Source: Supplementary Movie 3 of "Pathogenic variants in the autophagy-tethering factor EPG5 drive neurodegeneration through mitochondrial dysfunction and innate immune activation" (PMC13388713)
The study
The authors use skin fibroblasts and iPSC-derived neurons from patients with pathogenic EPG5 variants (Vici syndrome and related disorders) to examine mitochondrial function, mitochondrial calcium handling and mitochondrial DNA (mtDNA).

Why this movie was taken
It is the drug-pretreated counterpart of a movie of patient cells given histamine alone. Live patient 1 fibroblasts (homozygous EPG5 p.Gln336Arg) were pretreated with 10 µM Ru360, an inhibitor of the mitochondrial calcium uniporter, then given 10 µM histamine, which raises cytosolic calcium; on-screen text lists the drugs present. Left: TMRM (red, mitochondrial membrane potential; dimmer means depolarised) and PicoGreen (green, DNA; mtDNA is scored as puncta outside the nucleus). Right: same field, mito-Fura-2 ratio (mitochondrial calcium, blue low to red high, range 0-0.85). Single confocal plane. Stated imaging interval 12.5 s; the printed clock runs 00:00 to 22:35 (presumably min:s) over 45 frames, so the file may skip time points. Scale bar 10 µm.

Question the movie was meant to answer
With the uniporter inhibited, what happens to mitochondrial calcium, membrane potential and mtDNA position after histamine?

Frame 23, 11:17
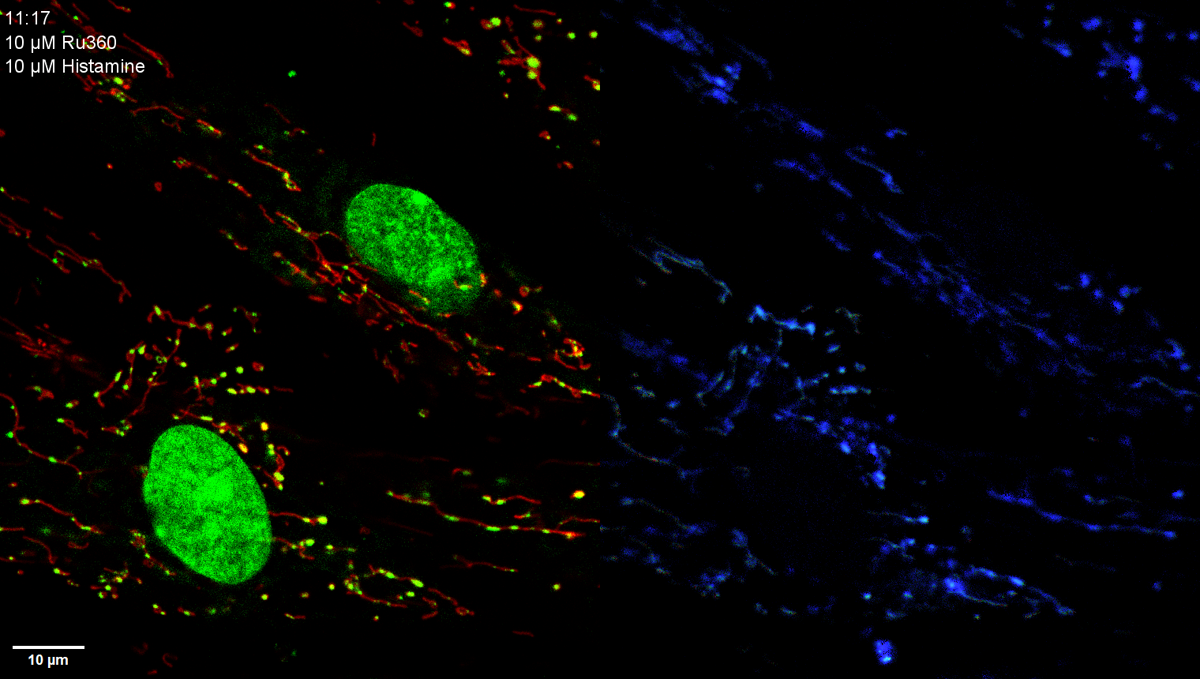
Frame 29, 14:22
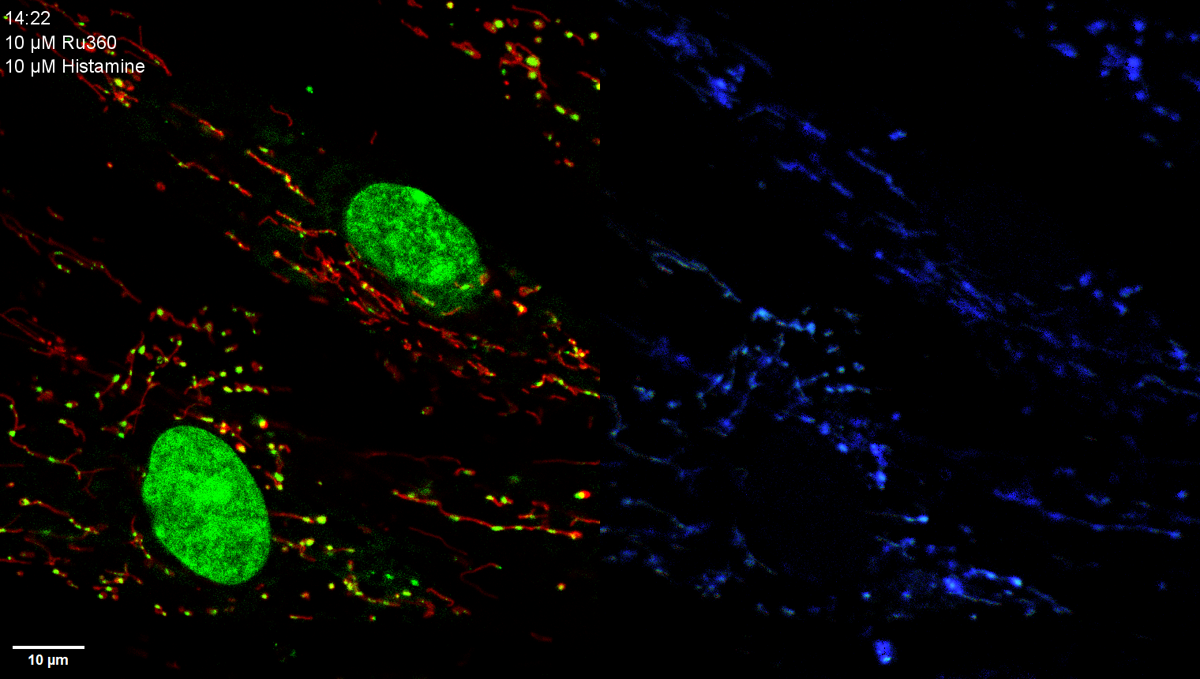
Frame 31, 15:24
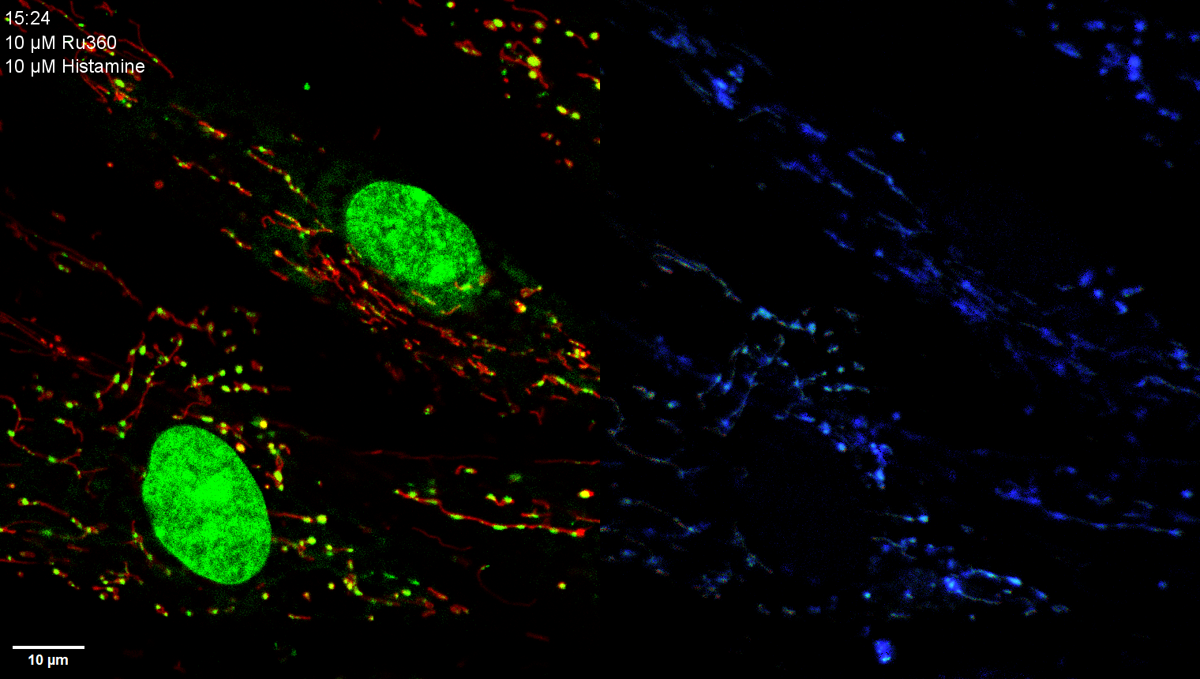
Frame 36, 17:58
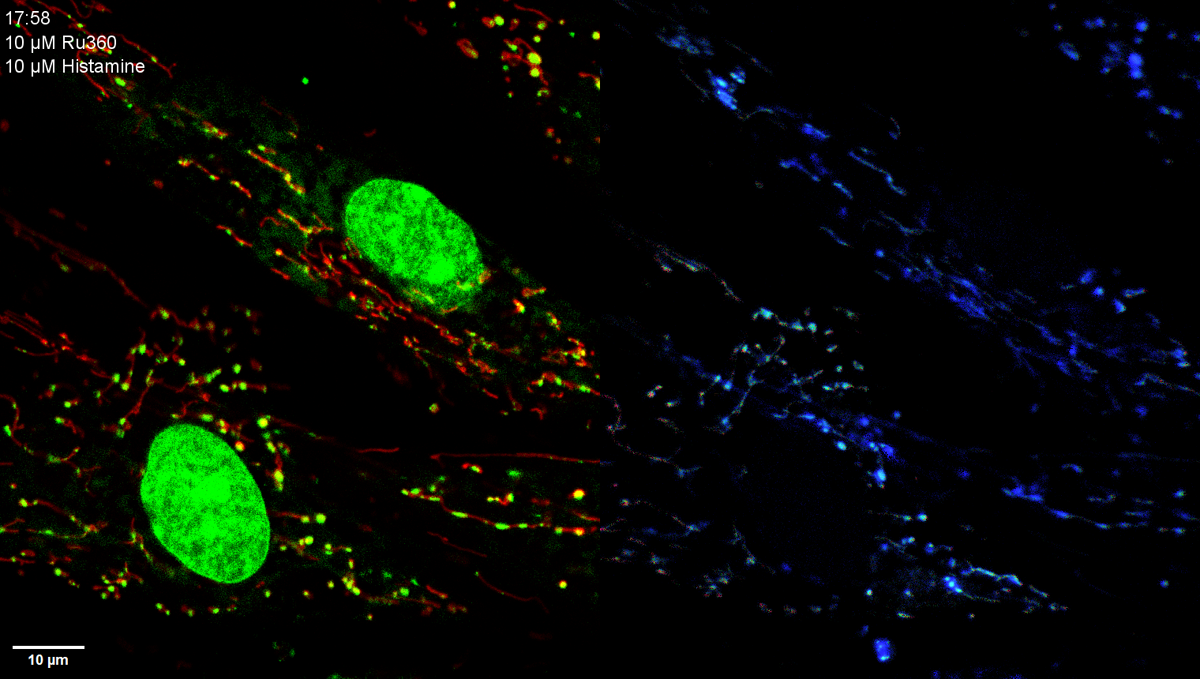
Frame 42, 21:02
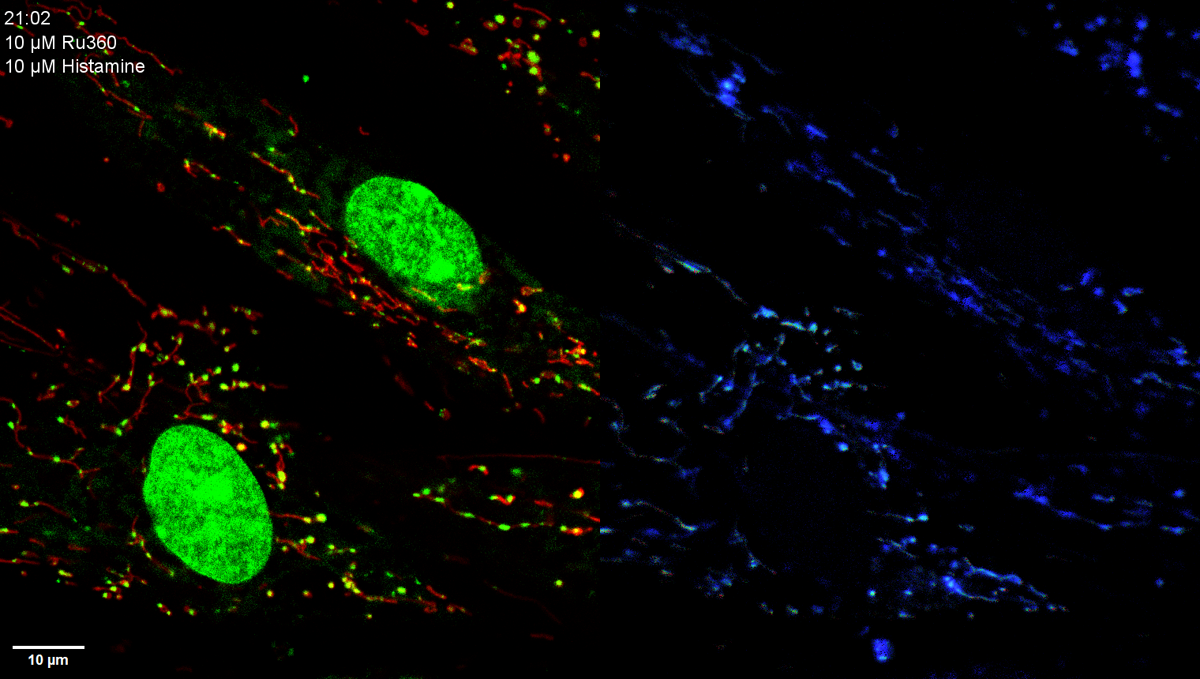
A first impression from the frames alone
Reversible blackouts in which nucleoid staining disappears and returns at the same place with the potential. Seen: a limb without TMRM at 10:16 and 10:46 is polarised again at 11:17, and its PicoGreen puncta fade and brighten in the same positions. A rounded mitochondrion dark at 18:28 regains TMRM by 20:32, and its nucleoid is brightening in its old place at 21:02. Known: some cationic DNA dyes need polarised mitochondria to stain nucleoids. Inference: live PicoGreen puncta counts partly read membrane potential, so fading of mitochondrial puncta cannot by itself be counted as loss of mtDNA. This bears directly on how the histamine-only condition is scored.

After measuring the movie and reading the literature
DNA dye fades when single mitochondria lose charge
When single mitochondria in these patient cells suddenly lose their electrical charge, the green dye marking their DNA usually dims about half a minute later and, in many but not all that regain charge, brightens again in the same place, so fading of the green spots is not by itself evidence that DNA was lost.

What cannot be tested comes first: no movie has uncoupler frames or a potential-independent DNA marker. The pattern below is seen; the mechanism is inferred.

The authors image patient fibroblasts with TMRM (potential), PicoGreen (DNA) and mito-Fura-2 (matrix calcium). The first reader saw DNA staining fade and return with potential. That is in the pixels. In the lower limb of the looped mitochondrion TMRM is lost at frames 21-22 and back at 23; its two nucleoids keep full PicoGreen in frame 21, halve in frame 22 and are bright again by frame 26. The rounded mitochondrion and short branch go dark at frame 37, regain TMRM at 41 and 42, and their nucleoids brighten at 42-43. The rounded one fades only partly.

Mito-Fura-2 persists in all three while TMRM is gone, so they remain in focus. Across the movie 33 nucleoid collapses kept Fura, in about 21 mitochondria. In 24 of 33 PicoGreen falls below 0.6 after the first dark frame, against 6% of 472 polarised neighbour traces; the group median is unchanged in the first dark frame and 0.44 later.

The coupling is not strict. Nine of 33 hardly fade. TMRM returned in 18; of 13 fades listed there, 8 recover to at least 0.84, 4 stay dim and 1 fades after TMRM is back. One nucleoid brightens with TMRM still absent, and three drop at once. In the histamine-only movie two mitochondria flicker with milder fading. Absence in the control movie is not established.

Best reading, about 75%: potential helps retain PicoGreen. Altered matrix chemistry changing dye binding fits equally well in time. For the recovering nucleoids neither needs DNA to move; for those that never recover, loss or exit is not excluded.

The nearest opened paper shows that SYBR Gold needs potential to label nucleoids, and the source calls PicoGreen potential-dependent. New here is only the time course at single nucleoids.

The first reader is right that fading is not proof of loss, but the authors did not score fading. They counted PicoGreen puncta outside the TMRM perimeter. The movie points to the opposite risk: a freshly depolarised mitochondrion holds a bright, TMRM-negative nucleoid. Whether that entered their counts is untested. Fixed TOM20/citrate synthase staining and cGAS overlap support their conclusion separately. Masking on mito-Fura-2 would be a simple check.

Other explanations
1. Matrix change (pH, ions, swelling, nucleoid decompaction) alters dye binding: fits timing and reversibility; not separable here. About 15%.
2. Real mtDNA exit or degradation. Against for the 8 of 13 that return in place; not excluded for the 15 nucleoids without TMRM recovery or the 4 that stayed dim. About 3% for the named cases.
3. Focus or drift. Against: Fura persists and neighbours are steady. For: 14 of 47 hits were dropped by the Fura or baseline filter, and local movement may explain some late non-recoveries. About 3% for the named cases.
4. TMRM-PicoGreen crosstalk or energy transfer. Against: group median is unchanged in the first dark frame; 3 of 33 drop at once. About 2%. The 20-36% Fura rise could be dequenching.
5. Bleaching. Against: recovery and steady neighbours. About 2%.

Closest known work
Nearest opened: PMC6143240 (SYBR Gold, passages): FCCP before loading lowers nucleoid labelling. Same principle; differs in dye, whole-cell uncoupling, no single-organelle time course or reversal.
PMC13388713 (source, opened): states potential dependence of PicoGreen; no fading-and-return trace seen.
PMC4244163 (passages): reversible TMRM flickers blocked by cyclosporin A; no DNA dye.
PMC4463621 (passages): PicoGreen puncta loss read as mtDNA loss.
Left as new: the lagged, often reversible PicoGreen course at single nucleoids. Ashley 2005 (recalled from memory) was not found or read and may already cover it; PMC9146742, PMC4265055, PMC5595809 seen only as listings.

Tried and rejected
Not run: FCCP response and potential-independent marker (not in the files); rate before histamine (search needs four earlier frames); re-scoring of the authors' counts; viewing all Movie 1 hits. Rejected: Movie 1 overlay and movement hits; Movie 2 hit (167,45), movement beside text, and hits that lost Fura; 14 of 47 Movie 3 hits failing the Fura or baseline filter. The neighbour p value (5e-15) treats puncta as independent, so the 21-group test is used instead. More events start at frames 28-41 (25) than 11-23 (8), but this was not corrected for detection.

